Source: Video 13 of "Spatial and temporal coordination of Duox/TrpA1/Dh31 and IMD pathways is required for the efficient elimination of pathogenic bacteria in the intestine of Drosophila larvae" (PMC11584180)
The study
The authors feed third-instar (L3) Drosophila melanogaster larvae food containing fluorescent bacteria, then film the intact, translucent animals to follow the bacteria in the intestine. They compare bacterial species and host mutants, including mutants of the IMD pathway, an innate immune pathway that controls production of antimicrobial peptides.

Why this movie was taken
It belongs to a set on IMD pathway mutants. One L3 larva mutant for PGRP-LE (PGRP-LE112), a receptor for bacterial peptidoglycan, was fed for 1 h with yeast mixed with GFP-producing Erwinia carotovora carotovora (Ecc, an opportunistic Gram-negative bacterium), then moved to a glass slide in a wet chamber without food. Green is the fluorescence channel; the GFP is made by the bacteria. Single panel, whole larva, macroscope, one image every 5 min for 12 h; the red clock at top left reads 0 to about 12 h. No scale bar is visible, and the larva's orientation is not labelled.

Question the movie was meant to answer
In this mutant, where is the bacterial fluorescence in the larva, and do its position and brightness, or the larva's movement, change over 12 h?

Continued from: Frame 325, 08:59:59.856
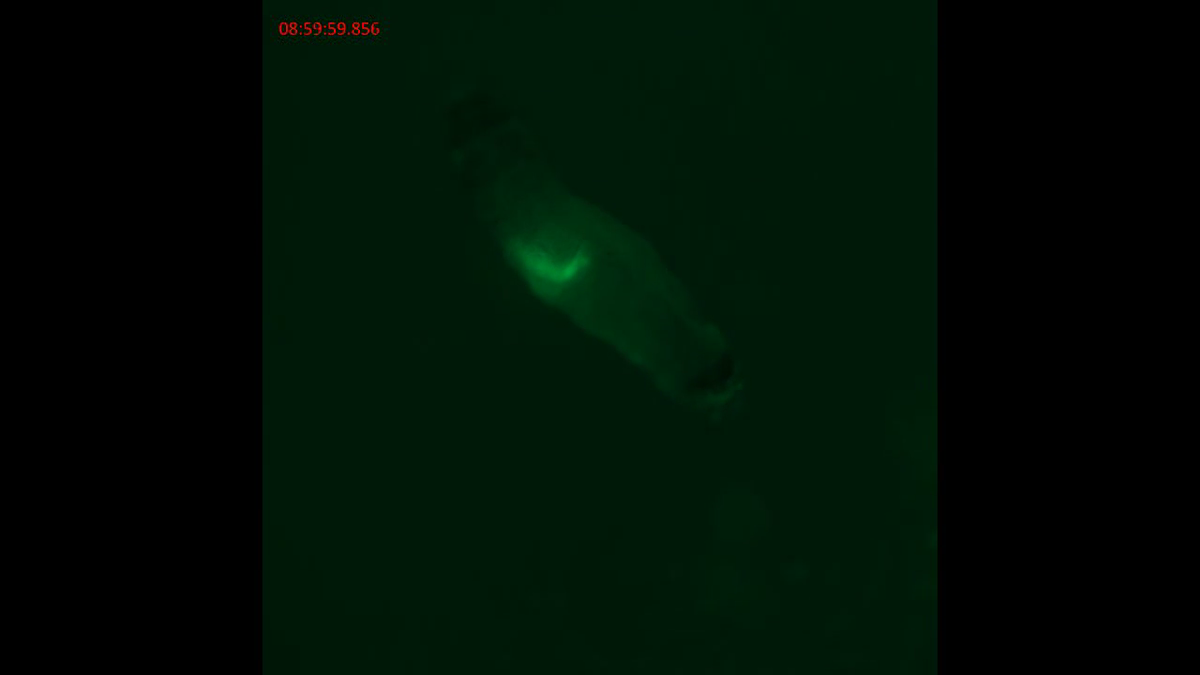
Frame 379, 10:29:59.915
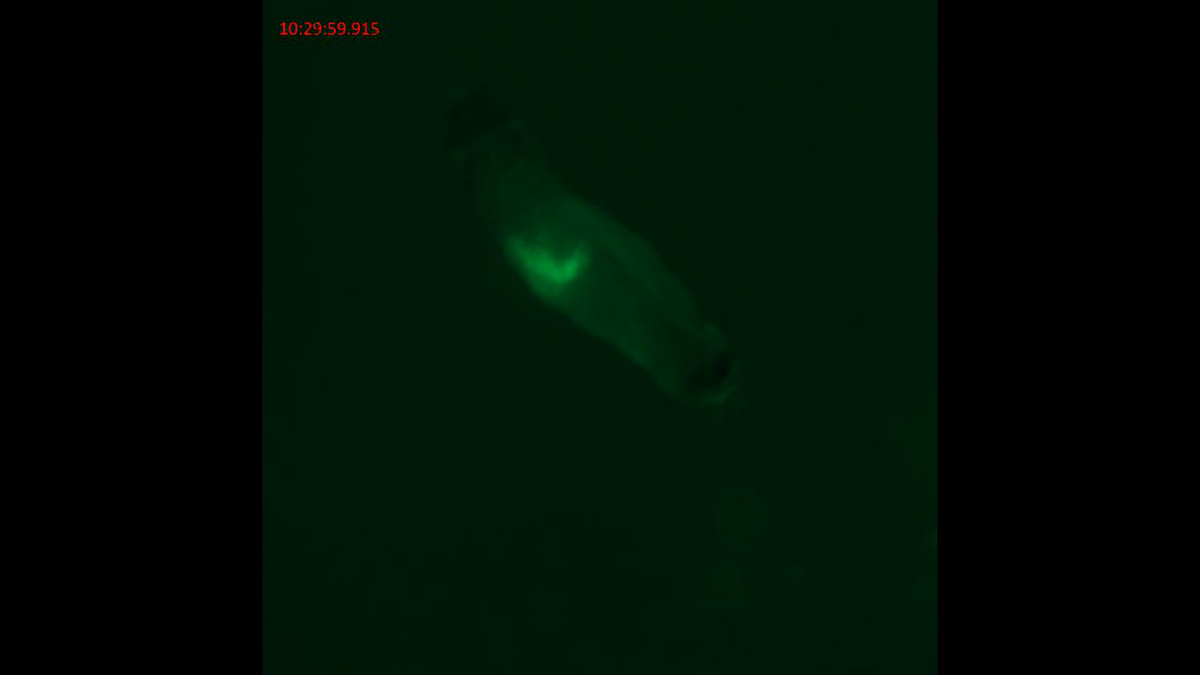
The dead or dying larva's gut still holds the Ecc in the same bend, and the bacterial mass now changes very little. Over 90 minutes the GFP band softens into a stubbier V, the thin inner edge of its midline arm blurs, and its brightness creeps up by less than a tenth, without clear thickening. The gut wall may be slackening as it decays, with overlying tissue clearing enough to let more light out; lysis releasing GFP a short way would also blur the edge. Slight local growth would look similar, but the mass does not expand.

The trunk develops a faint lengthwise crease, with a paler strip along the flank opposite the mass. Drying cuticle probably folds there, though a tracheal trunk showing through is possible. The strip is too dim and diffuse to suggest bacteria moving rearward. The spiracles fade further and the dark tail patch becomes less uniform, without spreading. No clear bacterial signal reaches the posterior half, and the larva makes no active movement.

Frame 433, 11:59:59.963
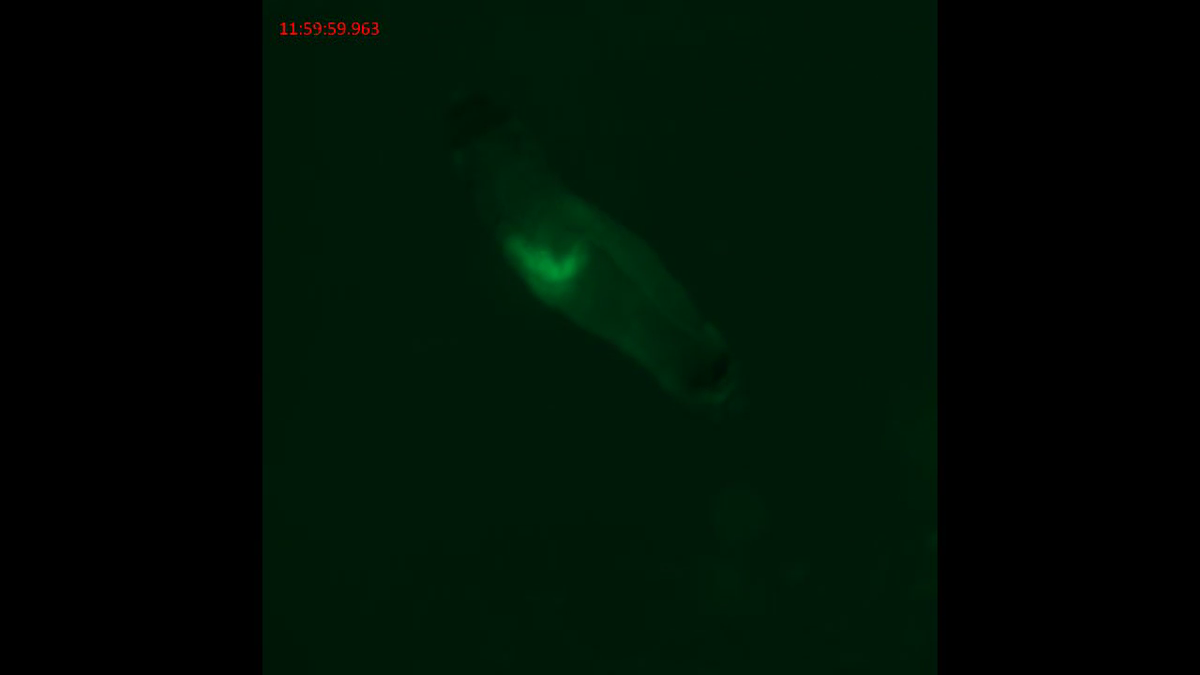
The dead or dying larva still holds its Ecc in the same anterior gut bend at 12 h, and almost nothing happens to them in these last 90 minutes. The GFP keeps its stubby V shape, brightness and edges, and only the flank arm creeps slightly forward. This argues against a fast, ongoing release of GFP or late bacterial growth. The carcass keeps collapsing slowly: the lengthwise crease becomes clearer and the rear trunk narrows a little, which favours folding, drying cuticle over a tracheal trunk.

Over the whole movie, this PGRP-LE mutant shows no visible passage of bacteria into the posterior half. Only the first hour or so, while the gut still rearranged its contents, can suggest active retention that does not need PGRP-LE. Later confinement could simply reflect lost peristalsis. The bacterial fluorescence fell substantially between about 1.3 and 3 h, and again more modestly around 7 h, but it never disappeared. That fits incomplete clearance, although lasting GFP cannot prove that the remaining bacteria survived, and this single larva cannot show whether infection, the mutation, fasting or drying caused its decline.

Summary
In fly larvae, visceral muscle moves swallowed food along the midgut inside the peritrophic matrix, while PGRP-LC and PGRP-LE are known to sense bacterial peptidoglycan and trigger IMD signalling. This larva lacks PGRP-LE. At time zero its Ecc fill a compact U just ahead of mid-body, probably at the valve-like bend where the anterior midgut meets the acidic region (PMC2933646). During the first hour the gut reshapes this mass without visibly advancing it. Between 60 and 65 min the mass abruptly becomes mottled and shifts toward the head and flank, while head and tail stay still and total GFP does not fall; the loop probably moved under other tissue.

The larva never crawls, and its small head movements end at about 55 min. From about 1 h 20 min its segments become notched, its anterior tissue dims and its bacterial GFP declines. By 4.5 h it appears dead or deeply paralysed, and darkening at the head, then at the tail from about 5 h, makes death likely. The bacterial mass becomes a shallow V by 9 h and remains in the same region at 12 h, while the carcass shrinks and folds.

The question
The movie answers most of it. Bacterial GFP stays at or ahead of mid-body throughout (0, 1:05, 4:30, 7:30 and 12:00), with no detectable passage into the posterior half; position changes only locally. Brightness changes in stages: the peak drops at 60–65 min without loss of total signal, the total then falls by nearly half between about 1:15 and 3 h, holds almost steady to 6 h, dips again until about 7.5 h and levels off without disappearing. Movement is limited to small head shifts in the first hour, then gives way to passive deformation.

Companion movies help place this. In the wild-type control fed Ecc (Video 1), the blocked GFP is essentially gone by 2.5 h and the animal keeps shifting for many hours; in a Relish mutant (Video 16), the GFP stays bright in a similar bend for 12 h. This larva lies between: a decline that starts at about the control's time but stops short. That fits retention that does not need PGRP-LE and incomplete clearance, perhaps with some response left through PGRP-LC, but one animal per genotype, early loss of movement and falling tissue glow make it only a suggestion. GFP cannot establish bacterial survival.

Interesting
1. The gut loop makes its last abrupt movement at 60–65 min, just after the larva's last head movement. Control and Relish-mutant larvae keep moving for hours longer. This could mark a spasm or the onset of paralysis; the change is certain, its cause is not. Faster imaging with a visceral-muscle calcium reporter and optical sectioning would separate contraction from a change in depth.

2. The head darkens before the tail, and both become darker than their surroundings, while the region around the Ecc does not. Melanin forming where air enters is plausible, but opaque dead tissue could look the same. Brightfield imaging, PPO1/PPO2 mutants, low oxygen and uninfected dead larvae would test this.

3. Ecc GFP first declines and then persists for hours in failing host tissue, without a bloom. Killing may have begun and stopped when the host failed; the survivors could be dormant or oxygen-limited, or the remaining GFP could come from dead cells. Bleaching and changing tissue could explain part of the early fall. Timed plating, a short-lived GFP and membrane-permeability dyes would distinguish these, and a peritrophic-matrix label would show whether that barrier survives.

